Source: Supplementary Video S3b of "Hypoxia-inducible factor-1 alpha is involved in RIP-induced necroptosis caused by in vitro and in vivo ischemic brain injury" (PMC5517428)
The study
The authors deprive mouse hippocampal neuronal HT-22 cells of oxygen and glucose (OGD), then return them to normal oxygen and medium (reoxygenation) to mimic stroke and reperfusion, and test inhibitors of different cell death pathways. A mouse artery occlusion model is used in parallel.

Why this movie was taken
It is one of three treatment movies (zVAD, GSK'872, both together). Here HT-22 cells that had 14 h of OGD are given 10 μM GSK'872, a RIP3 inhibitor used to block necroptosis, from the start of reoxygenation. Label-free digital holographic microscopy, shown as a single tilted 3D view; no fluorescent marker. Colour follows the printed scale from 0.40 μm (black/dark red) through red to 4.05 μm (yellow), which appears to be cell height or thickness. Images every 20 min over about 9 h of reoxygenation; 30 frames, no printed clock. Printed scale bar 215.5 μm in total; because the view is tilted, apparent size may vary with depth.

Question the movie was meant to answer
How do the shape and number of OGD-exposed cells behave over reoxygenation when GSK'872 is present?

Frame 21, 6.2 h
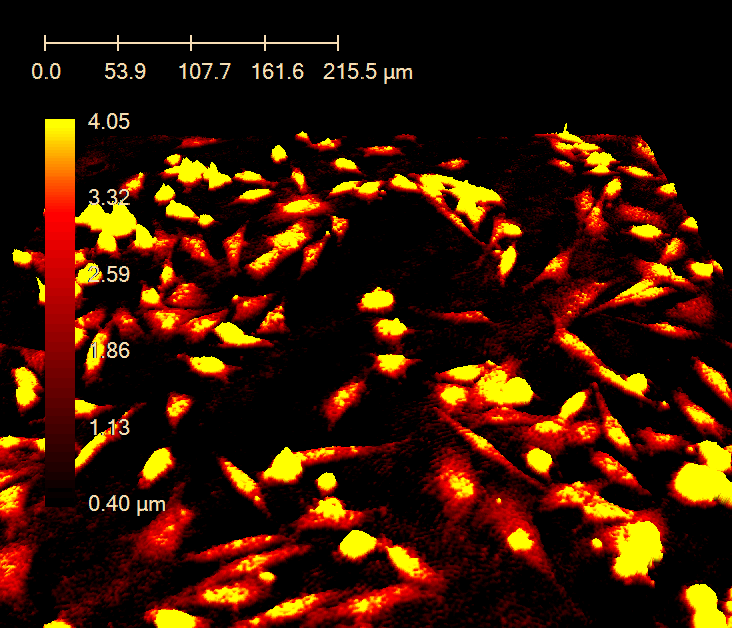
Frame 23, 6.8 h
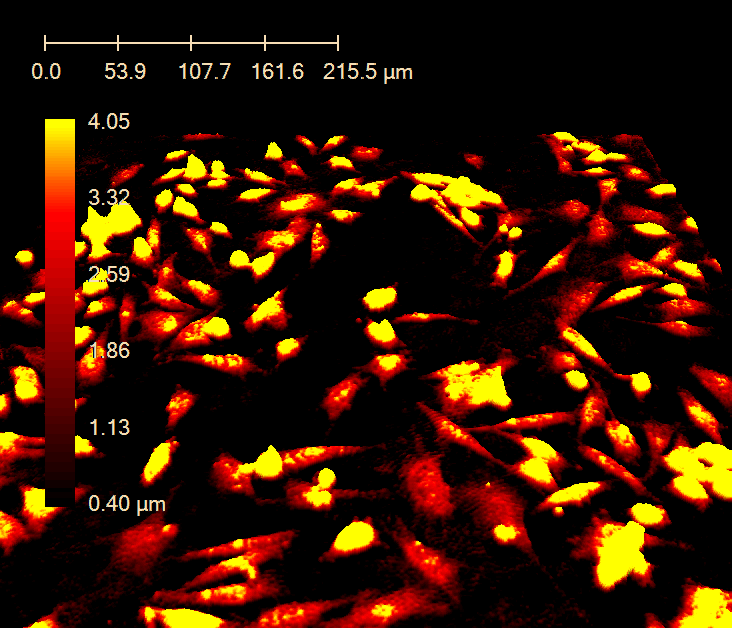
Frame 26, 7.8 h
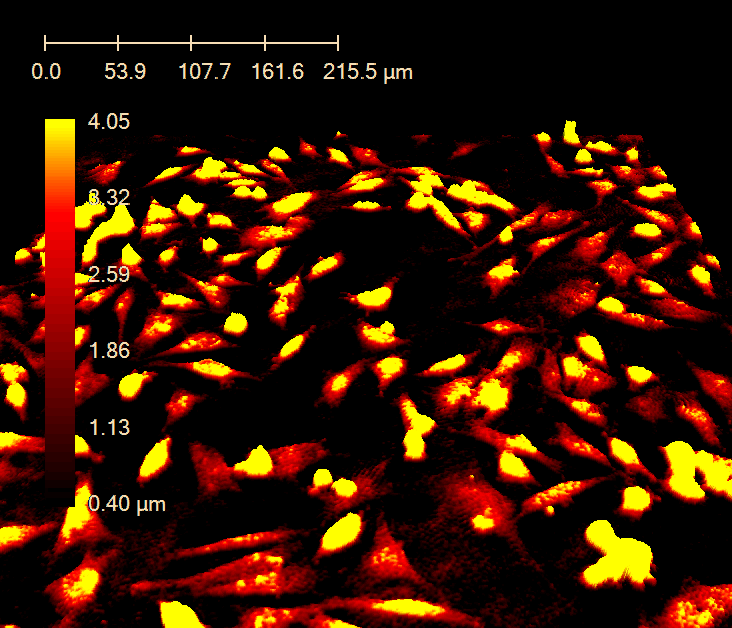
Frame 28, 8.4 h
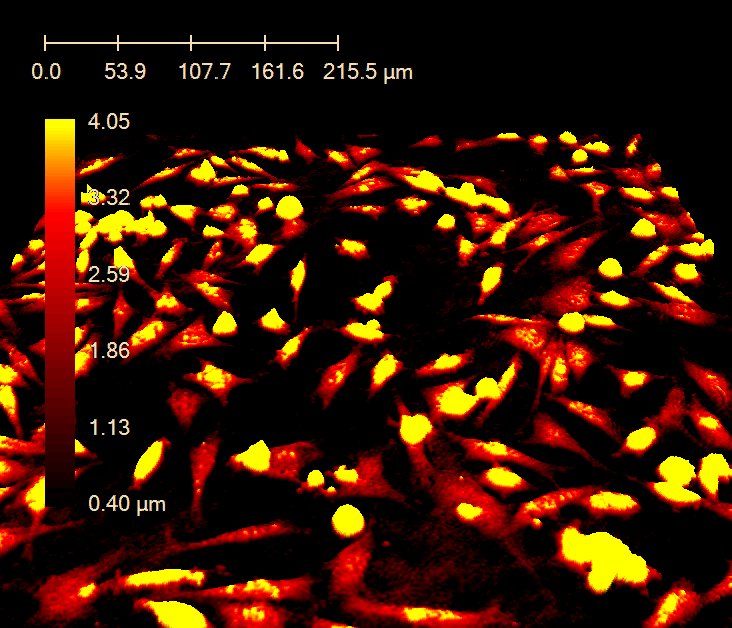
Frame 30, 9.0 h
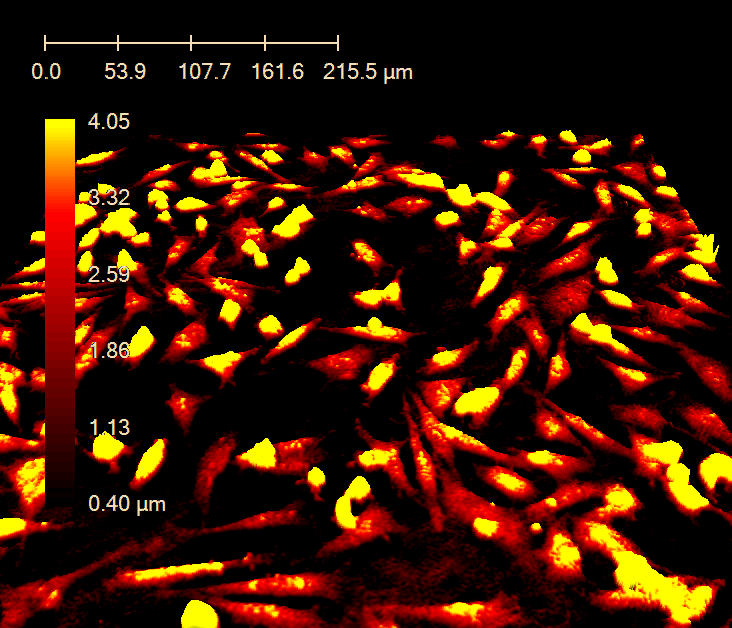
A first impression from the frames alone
Rounding and splitting cluster late, with several spheres becoming bilobed in one interval. Frames: clear sphere-to-pair sequences appear only from 6.8 h onward. One cell completes division at 7.1 to 7.8 h, one splits at 8.7 h, and at least four spheres are waisted at 9.0 h. Known: lack of oxygen and glucose can arrest the cell cycle, and release can partly synchronise cells. Inference: the lag of about 7 to 9 h suggests release from S or G2 more than from G1, which usually needs longer. Early clumping may have hidden earlier divisions, so a burst is not established.

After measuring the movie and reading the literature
Brain-derived cells visibly dividing after oxygen-glucose loss
Late in one movie several cells round up and start to split, five of them in the last 20 minutes, but neither a synchronised burst nor its cause can be shown, because earlier divisions could be hidden in clumps, one clear split comes at about 5.5 hours, and the movie ends before the five pairs separate.

What cannot be tested comes first. A burst needs divisions per cell per hour, follow-up after 9 h and a cell-cycle label; none is available here. The even-spread test I could run favours clustering (0.006), but it is post hoc and weak.

What is seen is cells becoming tall balls and pinching. A foreground cell rounds in frame 28 and is two bodies in 29; a left-field cell rounds in 25, is bilobed in 26 and separate by 28. In the last frame five cells that were spheres 20 min earlier are waisted. None of these five is seen to separate.

The stated start, 6.8 h, is too late. A cell near (634,414) goes from spindle to sphere to bilobed in frames 17-19, about 5.0-5.6 h. In shuffled strips I scored 8 definite splits among 47 candidates here: 0 of 5 in frames 1-10, 1 of 16 in 11-20, 7 of 26 in 21-29. Few early cells could be scored, since many sat in saturated clumps that later broke up. So late bias is not a rate.

Is five in one interval too many? For 120-240 cells (assumed) doubling every 8-20 h, 1.4-6.9 divisions per 20 min are expected. Five is ordinary in 7 of 9 combinations, but not with 120 or 160 cells at 20 h, and the paper's untreated value for 6-9 h is 19.34 h. My detector also misses divisions. These points go against my reading and keep a wave possible.

Other movies: every one of the four opened has at least one definite split, and none has five in an interval. Peaks of round cells as high as here appear with zVAD (11) and nearly so in normal culture (9). With one movie per condition, a GSK'872 effect is untested.

The paper already gives the bulk result: without inhibitor, doubling takes 17-20 h until 9 h, then 7.93 h, near control, and 9 h is called the turning point. I viewed Figures 1 and 2 and read the supplement legends, but not its images. Release from S or G2 cannot be judged: hypoxia work reports S arrest with others stopping in late G1, and G1-like quiescence kept after reoxygenation.

Conclusion: the cells divide, mostly scorable late, most likely through ordinary recovery plus better visibility (about 60%, inferred). A synchronised wave stays possible at about 12-15%. What is new is only the single-cell view. Counting divisions in unsaturated holograms from all conditions past 9 h would decide.

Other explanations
1. Partly synchronised mitotic wave after arrest (about 15%). For: 5 of 8 splits in the last interval; immediate S arrest under extreme hypoxia in the literature. Against: one split by 5.6 h, 0 of 4 other movies with the cluster, no marker, 5 of 5 pairs unfollowed, and the same source says other phases stop in late G1. S or G2 versus G1 is untested.
2. Pure visibility effect with a constant rate per cell (about 17%). For: clumping, saturation, few early candidates. Against: the published doubling time changes at 9-12 h, though by absorbance and without inhibitor.
3. Mostly touching neighbours, dying cells or debris (about 5%). For: persistent spheres and flickering clusters exist. Against: the five were single spheres in frame 29; two other cells gave two bodies.
4. Direct GSK'872 effect on the cycle (about 3%). For: most definite splits are in this movie (8 against 1-5). Against: divisions occur without it, and one movie per condition cannot test it.

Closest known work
Nearest, opened: PMC5517428 (source). Same cells and OGD model; growth recovers after 9 h. Differs: bulk absorbance, no inhibitor in that plot.
Opened in passages: PMC2033531. NHIK 3025 cells under extreme hypoxia: S arrests at once, others run on to late G1; DNA synthesis is delayed for hours after reoxygenation. Differs: human cells, flow cytometry, oxygen loss only.
Opened in passages: PMC7998378. RPE-1 cells accumulate in G1/quiescence in 1% oxygen and keep it for a time after reoxygenation.
Abstract only: PMC6805980, hypoxia/reoxygenation G2 arrest in HeLa.
Left as new: only single-cell views of division before and around 9 h in this model. Searches found no such time-lapse count, but covered open titles and abstracts only.

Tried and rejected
First detector rejected known mitotic spheres and was discarded. The replacement was set from 13 known positions; the merged cell at 28:(575,322) failed, and bilobed cells fail its roundness gate by design. Frame 18 (cell fraction 0.58, noise) was not used for whole-field values. A rate per cell per hour could not be made, because clumped cells cannot be counted in the rendered view. The untreated movie is a weak control: 12 h in 30 frames, different starting state, 19 candidates.

